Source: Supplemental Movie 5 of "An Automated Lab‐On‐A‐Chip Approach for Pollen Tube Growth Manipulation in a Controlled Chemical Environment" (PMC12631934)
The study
The authors grow single lily (Lilium longiflorum) pollen tubes in a microfluidic chip whose main channel carries parallel laminar streams of growth medium with different calcium concentrations. Changing the relative flow rates moves the interfaces between streams, so a calcium gradient can be placed at the tube tip.

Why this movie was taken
It is an example of the manual experiments, in which an operator sets the flow rates by hand. The middle stream contains 130 µM calcium (the standard growth medium), the side streams 5 mM. Single-panel greyscale fluorescence: the tube is stained with Calcium Green-1 AM (intracellular calcium indicator); Fluo-3 (free calcium in the medium) makes the side streams visible against the darker middle stream. The movie opens with a title card. Playback is 90 times real speed; no clock is visible in the frames checked. The paper gives one frame per 3-5 s for its recordings in general. Scale bar 100 µm.

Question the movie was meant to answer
How does the growing pollen tube behave, if it responds at all, when the boundary between the two calcium concentrations is brought to its tip?

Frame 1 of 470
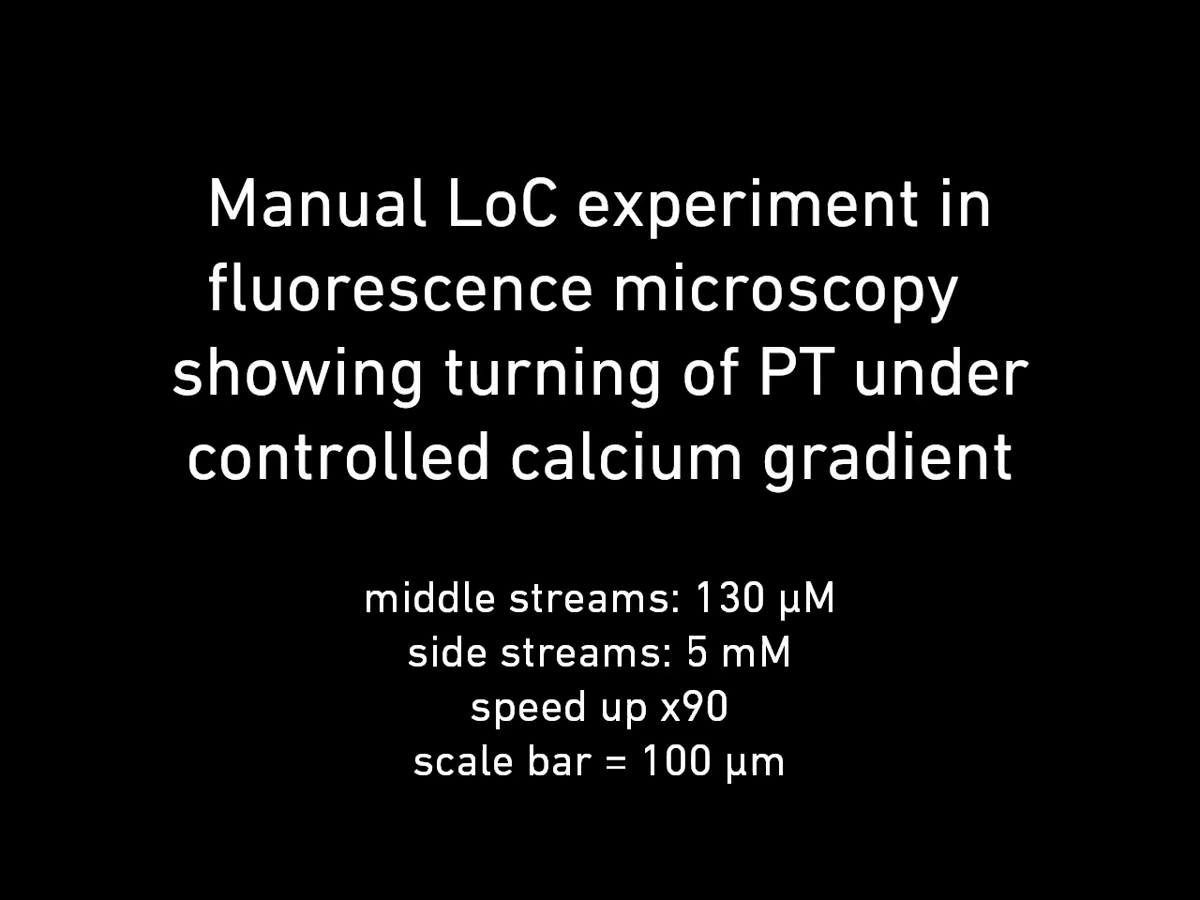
A lily pollen tube is a single cell that elongates only at its apex, where secretory vesicles fuse and deliver pectin-rich wall while turgor pushes the soft tip outward. In lily and other species, calcium enters through channels in the apical plasma membrane and maintains a steep cytosolic gradient, highest at the extreme tip. That gradient is often thought to stimulate exocytosis and organise the actin that carries vesicles there, although in oscillating lily tubes the calcium rise follows growth and secretion rather than leading them (PMC5371762). The flank that receives more vesicles, or yields more readily, sets the growth direction, so an asymmetry across the dome can steer the whole cell.

External calcium can act on this machinery in two opposing ways: it feeds the influx, but it also cross-links de-esterified pectin and stiffens the wall (PMC7569787). Here the 130 µM middle stream meets 5 mM side streams, a roughly 40-fold step, so the tip could turn toward or away from high calcium, slow, burst or carry on. Calcium Green-1 should report calcium inside the tube, while Fluo-3 marks the high-calcium medium.

No cell is visible yet. The opening card gives only the conditions and announces "turning", without a direction, so the tube's starting growth, tip calcium and position relative to the boundary remain unknown.

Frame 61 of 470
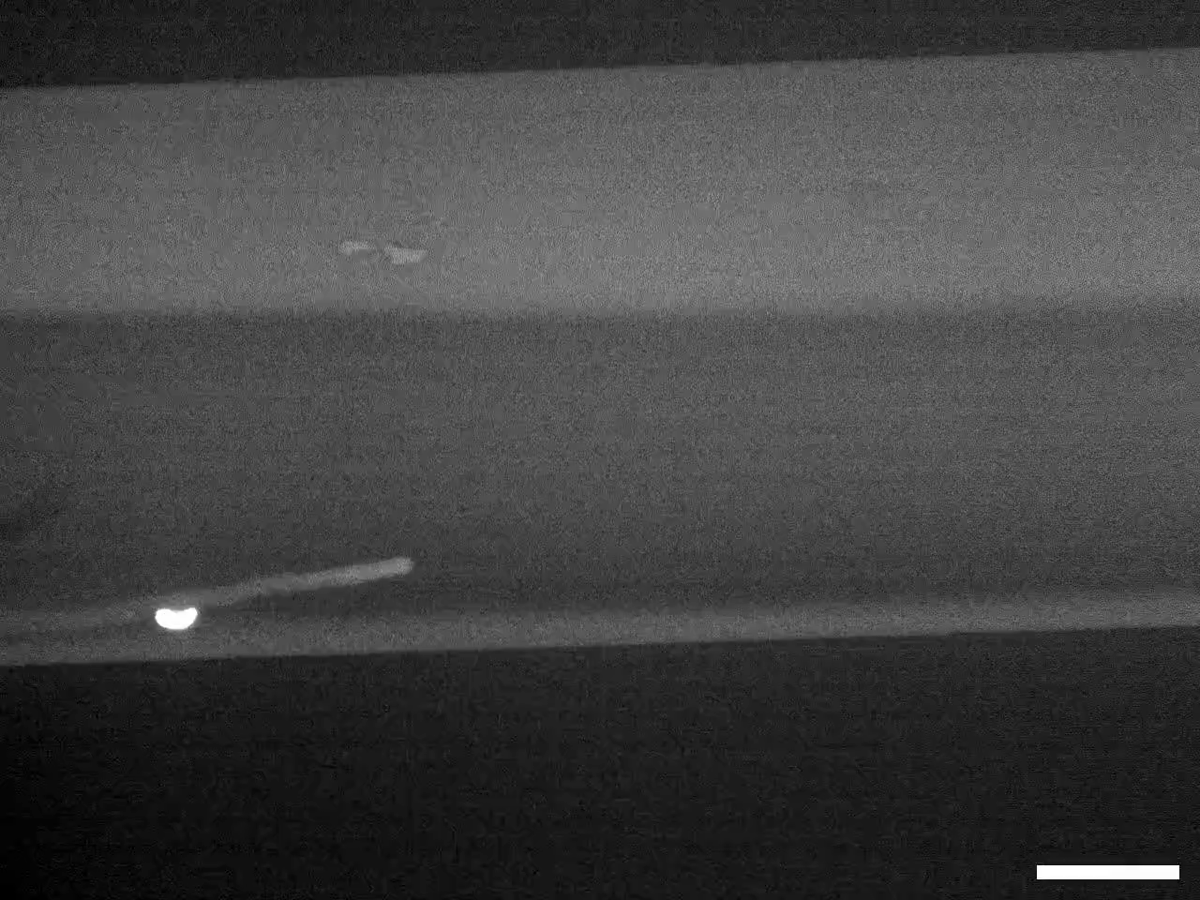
The pollen tube's growing apex lies in the 130 µM middle stream, so its calcium influx sites and soft apical wall are bathed in standard medium. Its older shank runs back through the narrow, Fluo-3-marked 5 mM stream. The distal tube is straight and angled slightly away from this nearer stream, whose edge lies about 30-35 µm from the tip; the opposite stream is roughly 175 µm away. High calcium around the shank probably has little influence on direction, because the mature wall there no longer expands. The dome is the part that should be able to respond.

Calcium Green-1 signal fills the visible tube without a clear tip-focused gradient. At this resolution, with a single-wavelength dye whose brightness also follows loading and tube thickness, that does not rule one out. The very bright body beside the shank is too small for an intact lily grain and may be debris. This first view of the cell sets the baseline, but cannot yet show growth or turning.

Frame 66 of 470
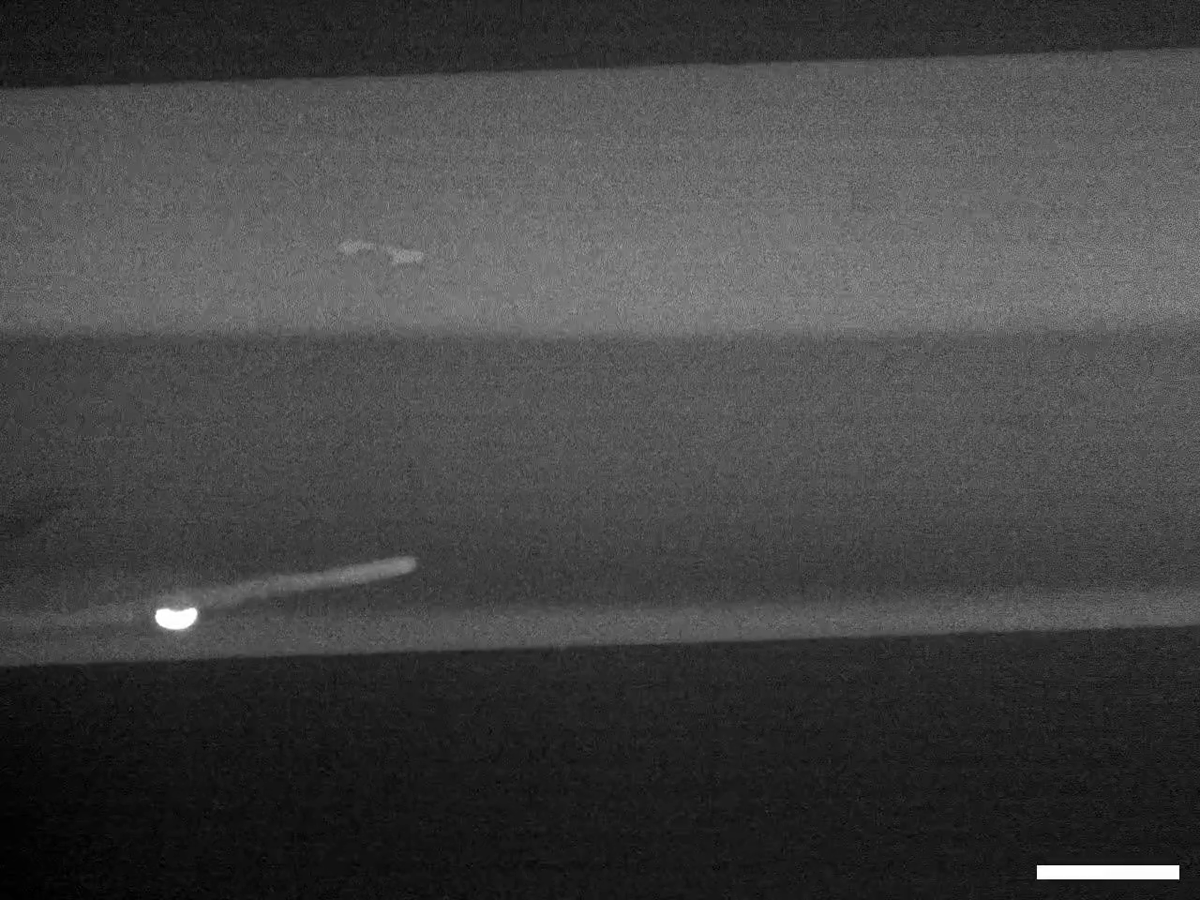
The apex still seems to be elongating straight ahead in standard medium: the tip lies about 2 µm further along its existing axis. That is near the resolution limit, but it accumulates in one direction over successive frames. At the paper's usual 3-5 s per frame it would be roughly 0.07-0.13 µm/s, which is plausible for lily, so vesicle delivery and wall yielding are probably continuing evenly around the dome.

The clearer change is outside the cell. The Fluo-3-marked edge of the far 5 mM stream has advanced steadily by about 15 µm toward the tube, as expected if the operator is changing the flow rates. It remains about 160 µm from the tip, and the sharp edge suggests that flow limits calcium spreading across the boundary. The dome has therefore probably not met the new gradient. Unchanged direction and Calcium Green-1 signal mark the pre-stimulus state, not insensitivity to calcium.

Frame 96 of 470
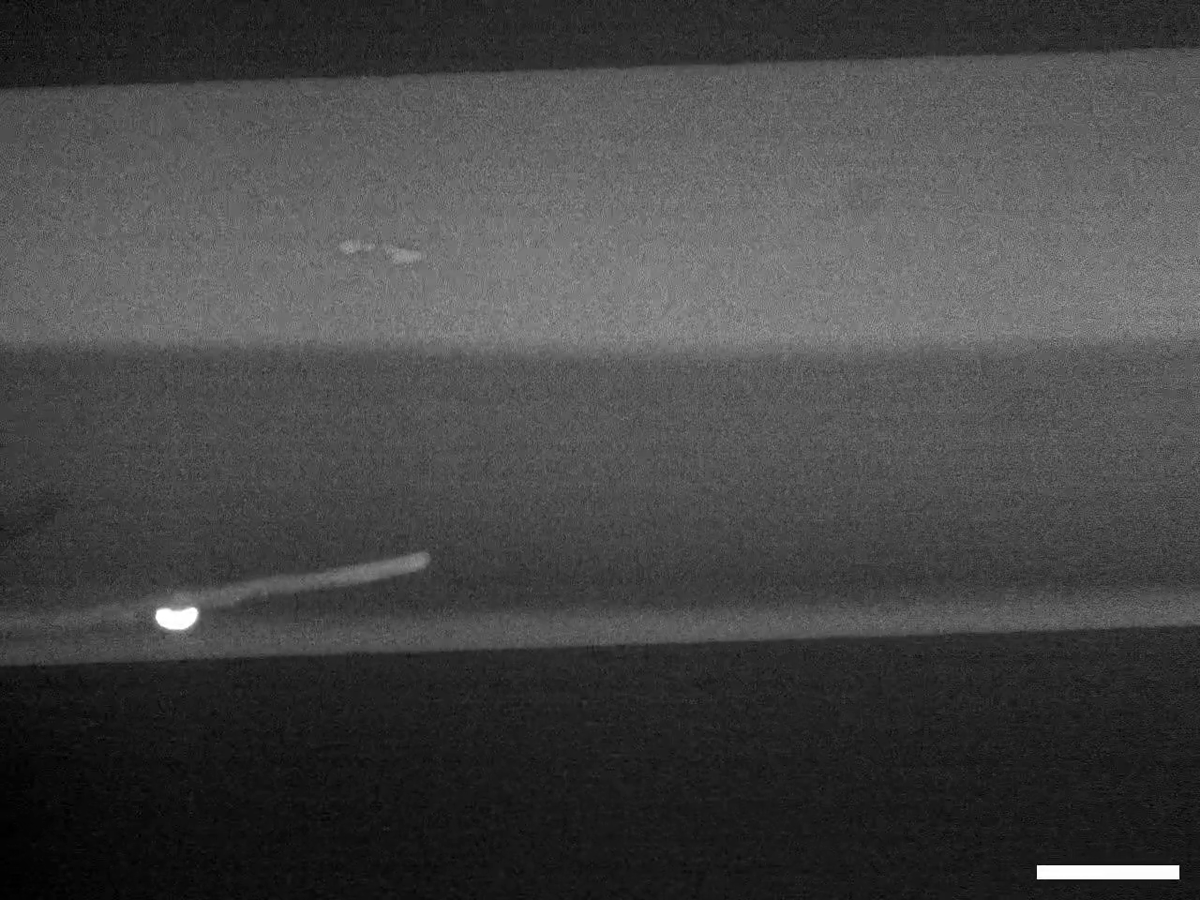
The pollen tube keeps elongating straight through a brief, one-sided brush with high calcium. The nearer, Fluo-3-marked 5 mM stream swells abruptly, probably a flow adjustment or instability, and envelops the shank. For about eight frames, some 25-40 s, it bathes the flank of the dome that faces it, while the opposite flank stays almost entirely in standard medium. It has largely withdrawn within about ten frames. The tip nevertheless advances about 10 µm over the interval, roughly 0.07-0.11 µm/s at the usual frame interval, with no visible stall or bend.

Vesicle delivery and wall yielding therefore probably stayed balanced at first, perhaps because the pulse was too short to alter channel activity or pectin cross-linking across one flank. A calcium step across the dome is nevertheless the kind of cue that could bias growth later, so a delayed response remains possible. The tube brightened during the pulse, but surrounding Fluo-3 prevents reading that as a cytosolic calcium rise. A bright speck on the flank behind the tip soon disappears; it was probably a trapped particle, since growth continues and argues against serious leakage.

The far 5 mM boundary still lies about 145 µm from the tip.

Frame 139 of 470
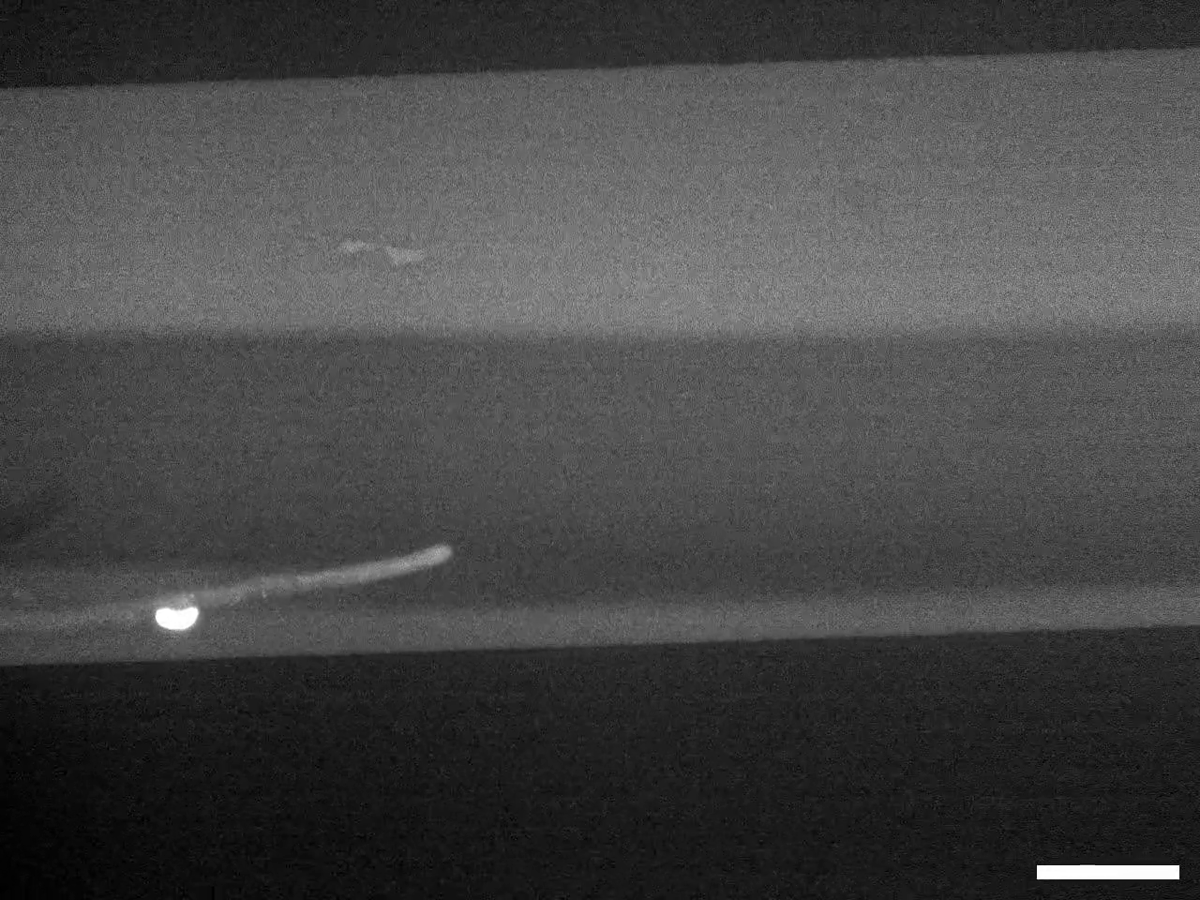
The pollen tube keeps elongating without a stall and may be starting a very shallow curve away from the nearer 5 mM stream. The apex adds about 16-17 µm, or roughly 0.08-0.13 µm/s at the usual frame interval, so turgor, wall supply and exocytosis remain sufficient after the earlier calcium pulse. That is no slower than before and gives no sign of lasting wall stiffening.

The new segment points some 5-10° further from that stream than the older axis. Slightly greater vesicle delivery or yielding on the flank facing the far stream could produce this. It might be a delayed response to the pulse, which bathed the opposite flank, but ordinary wandering is just as plausible at this size.

The nearer stream keeps washing on and off the older shank from frame to frame, while its edge opposite the tip holds still, now about 40-45 µm from the dome. The far Fluo-3-marked boundary wavers by about 10 µm. The dome therefore still grows in standard medium. Calcium Green-1 signal behind the apex has become about a fifth brighter, which could reflect dye loading, focus or cytosolic calcium; it is not concentrated at the extreme tip.

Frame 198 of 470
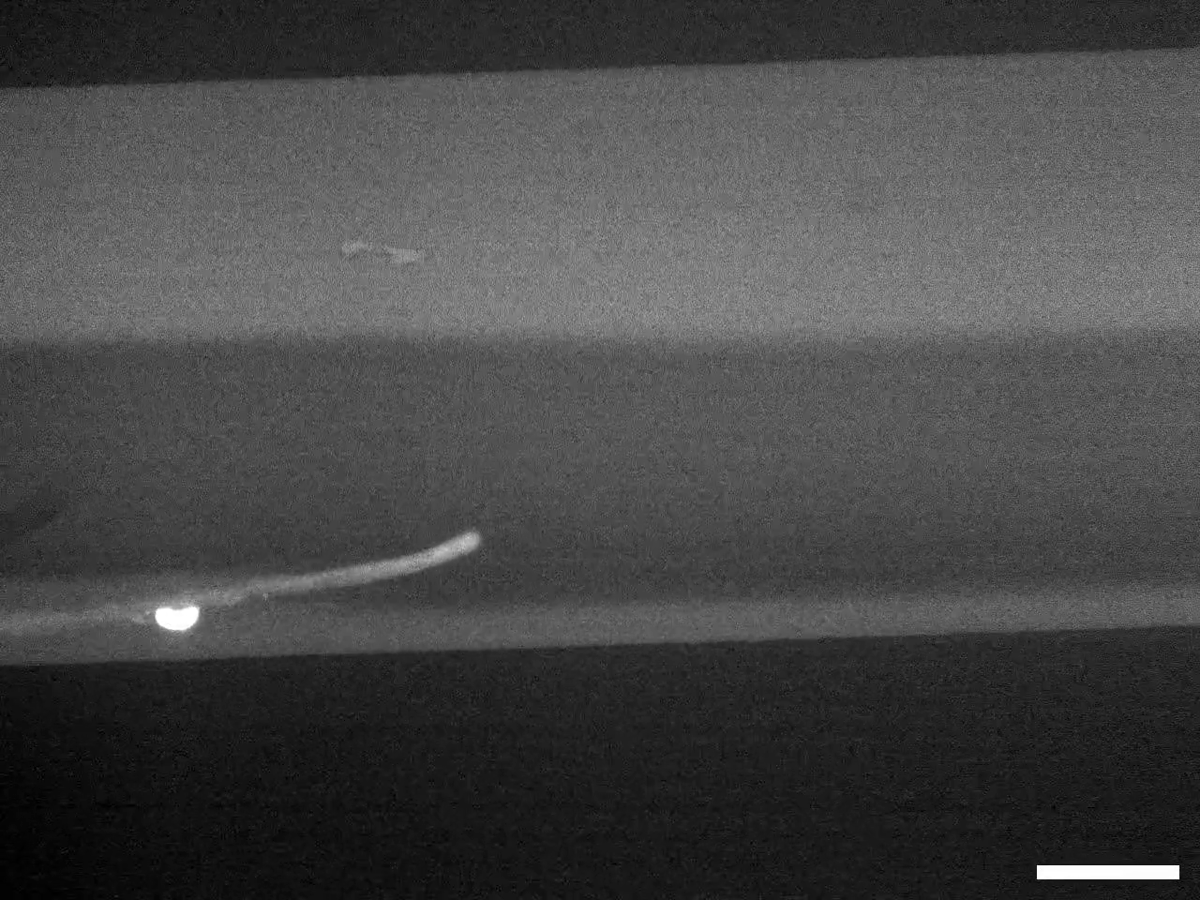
The pollen tube is now bending, away from the nearer 5 mM stream and toward the distant one. The apex adds about 22-23 µm, roughly 0.08-0.13 µm/s at the usual frame interval, so steering costs little or no growth. This newest wall points about 20-25° from the channel axis, against some 10° in the older shank. The curve builds gradually at the apex, which suggests a small, persistent bias in vesicle delivery or wall yielding across the dome rather than an abrupt reset of polarity.

That persistence makes random wandering less likely, but does not exclude it. The far boundary backs off by about 10 µm partway through and soon returns, and the nearer stream still flickers around the shank, but the edges stay about 45-55 µm and 140 µm from the tip, so neither stream touches the dome. A delayed effect of the earlier one-sided pulse is possible. So is a shallow calcium gradient beyond the nearer visible edge, since calcium diffuses faster than the bulkier Fluo-3. Calcium Green-1 continues to brighten along the distal tube, but shows no resolvable asymmetry across the dome that would separate these explanations.

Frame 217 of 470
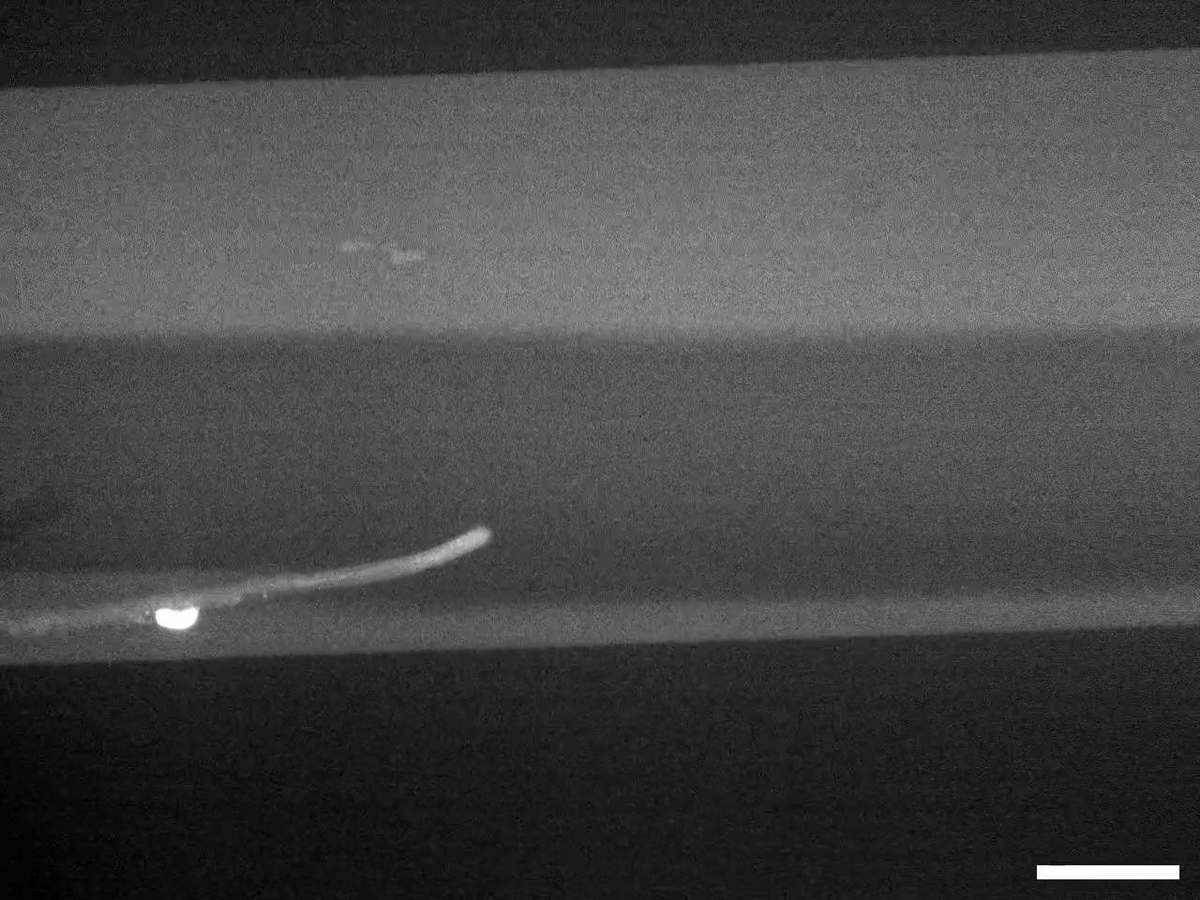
The pollen tube holds its new course, growing obliquely away from the nearer 5 mM stream. The apex adds about 7-8 µm, roughly 0.08-0.13 µm/s at the usual frame interval, so vesicle supply and wall yielding still keep pace with turgor. The newest wall points about 25-30° from the channel axis, too little growth to tell a tightening curve from a steady heading.

The curved part behind the tip keeps its position and shape as the apex extends. This supports growth-based steering recorded in set wall, since flow pushing the whole tube should have swung the existing shank too, and would tend to align it with the channel.

Opposite the tip the Fluo-3-marked boundaries barely move, remaining roughly 55 µm and 135-140 µm away, so no new step in calcium reaches the dome. Any weak gradient beyond the nearer edge should be fading as the tip recedes. Internally maintained polarity could now be enough to carry the heading. Calcium Green-1 shows no convincing change.

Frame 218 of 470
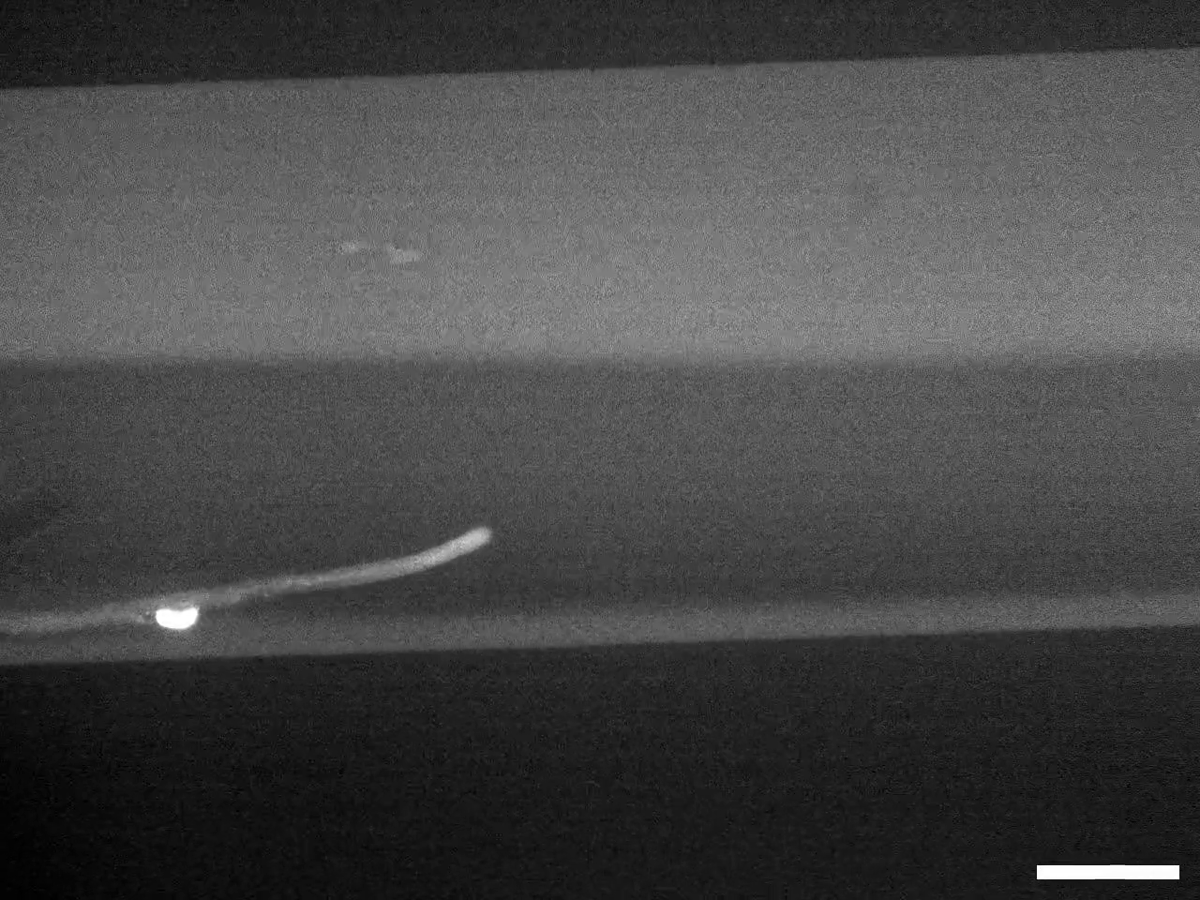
The tube's surroundings change within one frame, too briefly for the cell to show a growth response. The far Fluo-3-marked 5 mM boundary jumps about 15-20 µm toward the apex and now lies roughly 120 µm away. The far edge shifts as a whole without obvious broadening, which points to altered flow rates, probably set by the operator, rather than calcium spreading by diffusion. The nearer stream is off the older shank in this frame, but it has been washing on and off there in the frames before, so this need not belong to the same step.

The dome still sits in 130 µM medium, with no resolvable advance or change of heading. At the earlier rate it would add only about 0.4 µm per frame, so this is not a stall. The curved segment stays in place despite the flow change, further support for a bend set in the wall. Calcium Green-1 is unchanged at the tip; the duller surroundings of the shank reflect the absence of Fluo-3 medium, not falling cytosolic calcium.

